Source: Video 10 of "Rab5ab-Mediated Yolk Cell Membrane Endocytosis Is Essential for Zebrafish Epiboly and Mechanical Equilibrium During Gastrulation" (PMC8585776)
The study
During epiboly the blastoderm spreads over the large yolk cell. The authors inject morpholinos against rab5ab, a small GTPase gene linked to endocytosis, into the yolk syncytium only ("YMO" embryos), and examine membrane turnover, movements and mechanics.

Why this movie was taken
It is part of the mechanical analysis. One live rab5ab YMO embryo carrying membrane-GFP is filmed by two-photon microscopy in its middle plane, 350 µm deep; no control is shown. Left: fluorescence (grey). Right: mechanical power density, calculated by fitting a model (hydrodynamic regression) to measured velocity fields; blue negative (resistance to deformation), green zero, red positive, same colour scale throughout. Middle: map over fluorescence, covering part of the embryo. The percentage is the fit's relative mean square error. The printed clock runs 00:00 to 04:40, read as hours:minutes. Many frames are repeats. Scale bar 100 µm. The dose and poles are not labelled.

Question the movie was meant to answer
Where and when is mechanical power positive or negative in this embryo, and does the pattern change over time?

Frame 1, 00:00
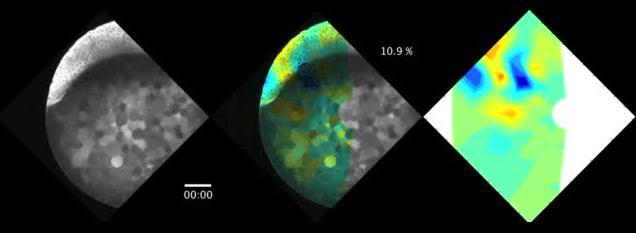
The blastoderm is still thick but already reaches close to the embryo's equator. Deep cells under a thin enveloping layer form a cap roughly 100 µm or more deep, sitting on one huge yolk cell; membrane-GFP outlines the dense cell mass. Its inner face is concave over the bulging yolk, and its margin leaves a little over half of the visible yolk surface uncovered, so epiboly is near 45–50% if the animal pole lies just beyond the thick end of the cap. The yolk interior is packed with globules beneath a darker zone bordering the blastoderm.

In normal embryos, the external yolk syncytial layer links to the enveloping layer margin. Actomyosin there pulls the margin vegetally, its ring contracting mainly once the margin is past the equator, while local endocytosis removes yolk membrane ahead of it (PMC12912265). Rab5ab knockdown in the yolk should impair that removal, so the experiment probes the mechanics that remain.

At this moment, inferred power is patchy and strongest around the blastoderm and adjacent yolk. The cap near its margin and the yolk just beneath the blastoderm resist deformation (negative power), while positive patches lie between them and in the yolk below the margin. Deeper, vegetal yolk is near zero. No organised belt of positive power marks the margin yet. These values are model estimates with 10.9% error, and without a control they cannot show what the knockdown changed.

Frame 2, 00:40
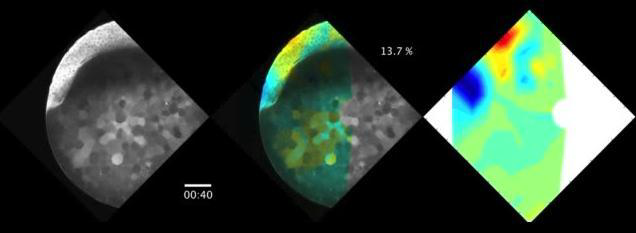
The blastoderm thins before it spreads far. In 40 minutes its animal and middle parts lose about a sixth to a fifth of their thickness, while tissue near the margin does not thin and the margin moves only about 20 µm vegetally; the yolk bulges further up under the cap. This fits late doming, in which deep cells intercalate radially and the sheet trades thickness for area, though single-cell movements cannot be followed here. The globule-poor zone beneath the blastoderm enlarges by roughly half. Globules near the embryo's axis drift about 10 µm animalward, so yolk contents are rising under the cap, although weaker signal beneath it could also add to the dark zone.

Inferred power is now concentrated within the blastoderm. Positive power strengthens in its outer part toward the animal side, suggesting active tissue deformation there. The resisting patch in the lower cap shifts closer to the margin; inside the embryo it is about as strong as before, because its deepest values lie outside the embryo's edge. The resisting patch in the yolk below the cap weakens, and the positive patch in the yolk below the margin fades to near zero. So the margin still reads as a resisting load, with no positive belt. Fit error has risen to 13.7%, and the strongest patches touch the map's edge, so their magnitudes are less secure.

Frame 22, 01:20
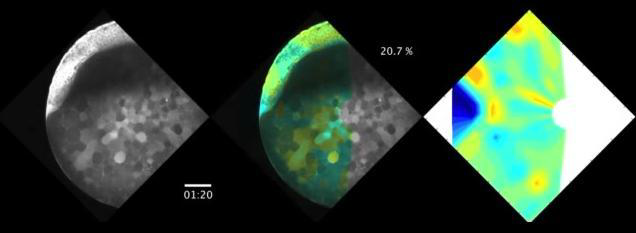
The blastoderm spreads slowly and thins only slightly further, mainly in its animal part, as the yolk keeps bulging beneath it. The margin advances a little over 20 µm vegetally, reaches the equator and tapers into a wedge. Continued radial intercalation probably supplies the area. Dark gaps also become clearer within the cap, perhaps widening spaces between deep cells. The globule-poor zone enlarges again, and the yolk circulates slowly: globules near the surface move about 9 µm vegetally while those near the axis move about 10 µm animalward, as expected if spreading tissue drags the outer yolk and the core returns.

Inferred power has weakened and rearranged. The strong positive patch in the animal blastoderm has faded to weakly positive, mid-cap cells now mildly resist, and lower-cap tissue about 150 µm behind the margin has switched from resisting to weakly positive. Resistance has shifted vegetally to the margin's tip, with a small positive spot in the yolk just inside it. This could be local yolk-layer activity, but it is not a continuous belt.

Fit error is now 20.7%, and the overlay shows almost all power inside the embryo close to zero, so these patches deserve caution. The deepest negative values lie mostly outside the embryo's edge.

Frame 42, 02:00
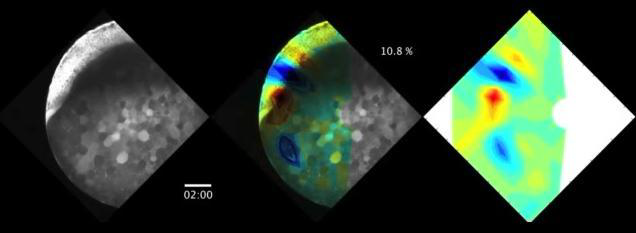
The blastoderm stops thinning and thickens over its middle and lower parts, by roughly 10–15%, while the margin creeps a little over 20 µm vegetally, just past the equator. Deep cells are probably accumulating there faster than the sheet spreads; movement of cells inward at the margin, which in other zebrafish embryos begins around this stage (PMC3008747), is one possible source, but no cells can be followed. The yolk keeps circulating slowly, with outer globules moving vegetally and axial ones animalward by roughly 5–10 µm. The dark gaps between deep cells are less distinct, so widening intercellular spaces now look unlikely as a lasting change.

The inferred mechanics reorganise far more. A strong positive focus now sits where the inner face of the marginal blastoderm meets the yolk, and a weaker tail reaches the yolk just below the margin. It has grown from the small spot seen earlier, so local activity there is more credible, possibly from the yolk syncytial layer, though the map cannot separate that layer from neighbouring cells. Strongly resisting regions flank it: one crosses the cap just animalward and continues into the yolk, the other lies in yolk vegetal to the margin. The animal cap remains mildly positive.

Fit error has halved to 10.8%, and the negative peak outside the embryo is gone, so the margin-tip resistance at 01:20 was probably largely an edge effect.

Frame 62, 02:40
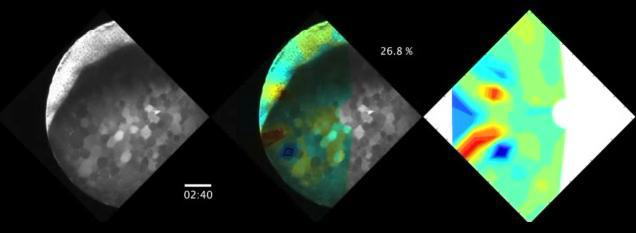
The blastoderm changes shape in opposite ways along its length. Its middle part thickens again by roughly a tenth, forming a shoulder further from the margin, while tissue within about 100 µm of the margin narrows by a quarter to a third into a long wedge. The margin advances about 30 µm, more than before. Deep cells are therefore probably redistributing within the sheet, or collecting behind a leading edge that is pulled ahead; inward-moving cells travelling animalward could also make the shoulder. The globule-poor zone hardly changes in area. The yolk keeps circulating at about the earlier pace, outer globules moving roughly 13 µm vegetally and axial ones 9 µm animalward.

Positive power now has its main centre in yolk just vegetal to the margin, flanked on its inner, vegetal side by a compact resisting spot. The focus at the inner face of the marginal blastoderm shrinks, and strong resistance across the cap gives way to mild resistance. Contractile actomyosin of the external yolk syncytial layer would be expected near this place from other work, but actomyosin is not labelled here, and the positive band reaches about 100 µm into the yolk, far deeper than that thin cortical layer.

Fit error has jumped to 26.8%, the band runs to the map's edge, and the broad negative patch beside it lies mostly outside the embryo, so this vegetal shift remains tentative.

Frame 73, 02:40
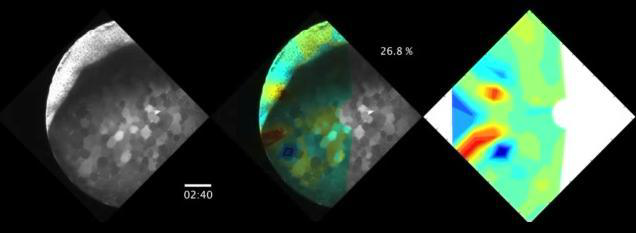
The embryo shows no new behaviour here. The clock stays at 02:40, the fit error is still 26.8%, and the blastoderm, margin, yolk globules and power map are all unchanged. This is a repeated time point, so the stillness does not mean that epiboly has paused or that the power pattern is stable.

Within this one map, some features are better placed than others. The positive focus at the inner face of the marginal blastoderm and the compact resisting spot in the yolk vegetal to the margin both lie within the embryo. The strong positive band just below the margin is only partly in superficial yolk, because it continues past the embryo's surface. Some of its strength could therefore come from the fit at the boundary rather than from contraction in the yolk syncytial layer. Persistence of the band at a later time with lower error would strengthen the contraction reading.

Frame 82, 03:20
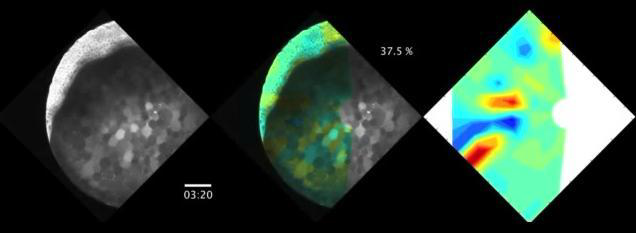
The margin now advances more clearly, by nearly 40 µm in 40 minutes, drawing the thin marginal wedge further over the yolk. Tissue within about 100 µm of the margin thins strongly and the lower cap thins by about a tenth, while the animal part does not thin, so the new coverage probably comes from the marginal half of the blastoderm. The yolk loop weakens: globules near the axis still drift about 7 µm animalward, but those near the surface no longer move together.

Positive power remains in two places: in yolk just inside the marginal blastoderm, with only a mild positive patch in the tissue itself, and beside the superficial yolk vegetal to the margin. Resistance now separates them, and the compact resisting spot in vegetal yolk is gone. The animal cap has become neutral to mildly resisting.

Persistence of the vegetal band is compatible with yolk syncytial contraction, but does not confirm it: fit error reaches 37.5%, the band's peak lies at or beyond the embryo's edge, and the overlay shows only weak positive power inside. The alternating bands could partly reflect poor fitting.

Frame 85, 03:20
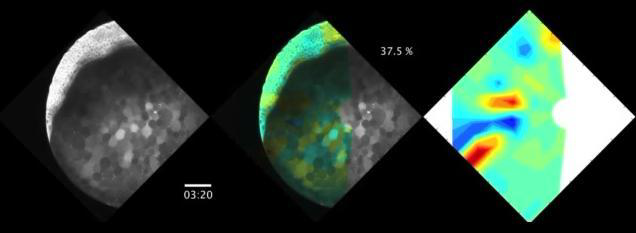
The embryo shows no new behaviour: the clock stays at 03:20, the fit error is still 37.5%, and the tissue and power map are unchanged. This is a repeated time point, so it says nothing about whether epiboly has paused or the power pattern is stable.

Within this map, the inner positive focus peaks several tens of micrometres deep in globule-poor yolk, not at the blastoderm's inner face as at 02:00. The internal yolk syncytial layer is a thin cytoplasmic layer beneath the blastoderm, so contraction there would not by itself place power this deep. Sheared yolk could, but this yolk is dim and has little texture, so its measured velocities may be poorly constrained. The adjacent resistance shares that weakness, and its other end runs past the embryo's surface. Both patches look strong in the separate map but appear at the same places only faintly in the overlay, so the two panels do not give one strength. With the high fit error, neither should yet be assigned to a particular structure.

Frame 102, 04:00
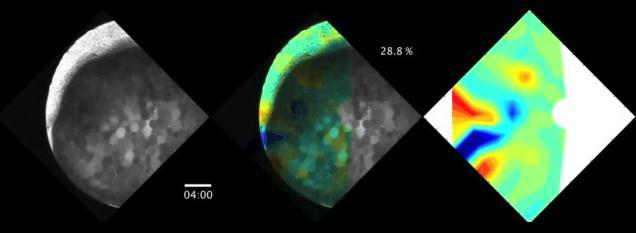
The margin keeps creeping vegetally, by a little over 30 µm, and the blastoderm thins behind it. The marginal half loses about a tenth or more of its thickness, the animal part much less. The leading 80 µm or so is now a sheet only 10–20 µm thick, marked off from the thicker deep-cell mass by small dark gaps. It probably consists of enveloping layer over yolk syncytial layer, with the deep cells lagging behind, though no marker separates these layers. Globules shift only slightly and without the earlier loop.

The inferred mechanics alternate along the surface. The marginal blastoderm has become positive, while the thin leading sheet and the adjoining superficial yolk now resist strongly. The positive focus beyond them persists but is smaller and more vegetal. One possibility is that marginal tissue drives spreading against a stiff yolk surface, as impaired membrane removal might produce, but no control or membrane measurement here tests that. The animal cap is near neutral.

The deep positive focus at 03:20 has gone; a resisting spot now lies close by, and another positive spot appears under the cap. Such reversals in nearly still yolk suggest poorly constrained fitting. Error has fallen only to 28.8%, and the marginal positive peak lies outside the embryo, so these strengths remain uncertain.

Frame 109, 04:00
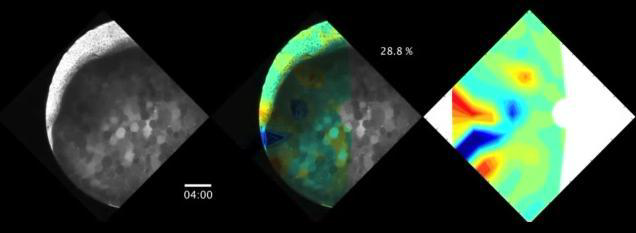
The embryo shows no new behaviour here: the clock stays at 04:00, the fit error is still 28.8%, and the blastoderm, margin, yolk and power map are unchanged. This repeated time point does not show that the margin has stalled or that the mechanical pattern is stable.

Within this map, positive power spans the thickness of the marginal blastoderm, so it cannot be assigned separately to the enveloping layer, deep cells or underlying yolk syncytial layer. Strong resistance covers the thin margin tip and lies partly inside the embryo, so it is not only a feature outside the edge. It also reaches several tens of micrometres into the yolk, deeper than a thin surface layer. My earlier suggestion of a stiff yolk surface was therefore too narrow: drag from yolk or poor fitting in this dim region could contribute. The more vegetal positive focus sits at the embryo's edge and remains weak evidence for yolk syncytial contraction.

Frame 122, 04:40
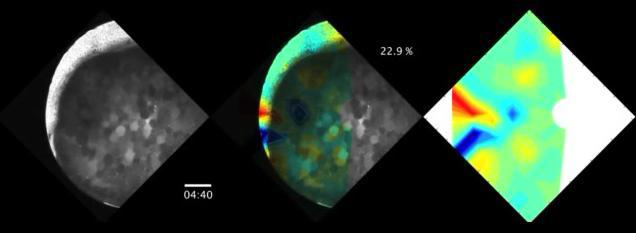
The margin keeps creeping vegetally, by just over 30 µm in 40 minutes, and the blastoderm behind it thins by about a tenth across its middle and marginal parts, leaving the animal part thickest. Deep cells and enveloping layer are therefore still spreading over the yolk, despite the knockdown. The thin leading sheet keeps a length of roughly 80 µm, so the front of the deep-cell mass advances too but does not catch up. The yolk globules move less than 10 µm, mostly animalward, with little visible bulk flow.

The marginal power pair persists: positive power strengthens across the marginal blastoderm and reaches the adjacent yolk, while strong resistance remains just vegetal to it. Because the pair stays nearly in place as the margin moves, the resisting zone now lies behind the tip, which has become weakly positive, and close to where the leading sheet meets the deep-cell mass. This weakens my idea that resistance marks yolk surface ahead of the margin; shear between advancing tissue and underlying yolk is another possibility.

The vegetal positive focus fades, weakening the case for sustained yolk syncytial contraction there. Elsewhere power is mostly near zero, apart from a compact resisting spot in globule-poor yolk. Error falls to 22.9%, so the pair is more credible, but both bands run past the embryo's edge, leaving their strengths uncertain.

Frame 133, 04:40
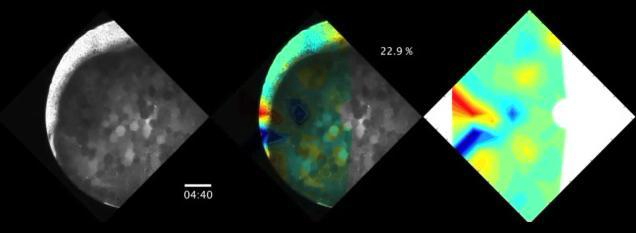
The embryo shows no new behaviour: the clock stays at 04:40, the fit error is still 22.9%, and the tissue and power map are unchanged. This repeat says nothing about whether the margin has paused.

Within this map, the strongest positive power lies in the blastoderm roughly 175 µm behind the margin's tip, within the deep-cell mass. The strongest resistance lies about 80 µm behind the tip, where the thin leading sheet meets that mass. In normal embryos, contractile yolk syncytial actomyosin sits at and just ahead of the margin. Only weak positive power appears there now, so the main focus is poorly placed to report that belt. Deformation of the thinning blastoderm is another candidate source.

The compact resisting spot deep in globule-poor yolk lies close to the one at 04:00. Its recurrence makes it less likely to be a one-time fitting fluctuation, but that yolk's weak texture still limits confidence. Across the movie, the pattern clearly changes, without a stable positive belt following the margin. Lacking a control, this cannot be attributed to the knockdown.

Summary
During epiboly the blastoderm, made of deep cells under an enveloping layer, thins and spreads over the yolk cell. In normal embryos, contractile actomyosin in the external yolk syncytial layer helps pull the margin vegetally, while endocytosis removes yolk membrane ahead of it (PMC12912265). This embryo has rab5ab knocked down in the yolk only, yet its blastoderm still spreads.

At 00:00 the cap is thick and its margin lies just short of the equator. By 01:20 the cap has thinned by about a fifth, mostly in the first 40 minutes, and a dark, globule-poor zone has enlarged beneath it. The middle of the cap then thickens again until 02:40, while tissue near the margin narrows into a wedge; from 03:20 to 04:40 the marginal half thins steadily. The margin speeds up from 20–23 to 30–37 µm per 40 minutes and advances roughly 200 µm in all, to about 70% epiboly. From 00:40 to 02:40 the yolk circulates slowly, vegetally near the surface and animally near the axis; this loop then weakens. Radial intercalation and, later, redistribution near the margin probably supply the new area, but individual cells cannot be followed. This movie has no control. In a companion movie of the study a control embryo nearly closes within about five hours, so this one looks slow, but starting stage and dose are not matched.

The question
The movie answers this partly: power clearly changes in place and time. At 00:00 positive and negative patches mix in the cap and adjacent yolk. At 02:00 a strong positive focus lies where the marginal blastoderm meets yolk, flanked by resistance. At 04:00 and 04:40 positive power crosses the marginal blastoderm, with resistance just vegetal to it, while most other regions are near zero. No stable positive belt follows the margin.

The 00:00 and 02:00 maps are best supported (about 11% error). The map and overlay agree on where patches lie but not on strength: at 01:20 and 03:20 (37.5% error) patches strong in the map are faint inside the embryo, so strengths should not be compared between times from the map alone. Late peaks cross the embryo's edge. In the companion comparison, a control shows stronger patches in the yolk for most of the time, while a rab5ab embryo has one brief strong pair near the margin. With one embryo each, this suggests weaker yolk mechanics after knockdown without proving it.

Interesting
1. The leading 80 µm of the margin becomes a sheet 10–20 µm thick by 04:00, separated by dark gaps from the deep-cell mass. Deep cells may lag behind the enveloping layer and yolk syncytial layer. I am confident of the sheet, but unsure which layers form it. Nuclear and enveloping-layer markers, with control embryos, would show this.

2. The cap thickens again between 01:20 and 02:40, in a shoulder that moves animalward. Inward-moving mesendoderm or deep cells piling up behind a slow margin could cause it. I am fairly sure of the thickening and unsure why. Tracking labelled nuclei in control and YMO embryos would separate these. The dark yolk zone, by contrast, also appears in the control, so it is not specific to knockdown.

3. A thin bright line appears on the yolk surface near the presumed vegetal pole at 04:00 and is clearer at 04:40, far from the margin and at the border of the imaged field. It could be membrane accumulating or folding where removal is impaired, but an optical effect is possible. Confidence is low. Surface imaging with an endocytosis dye, in control and YMO embryos, would test it.

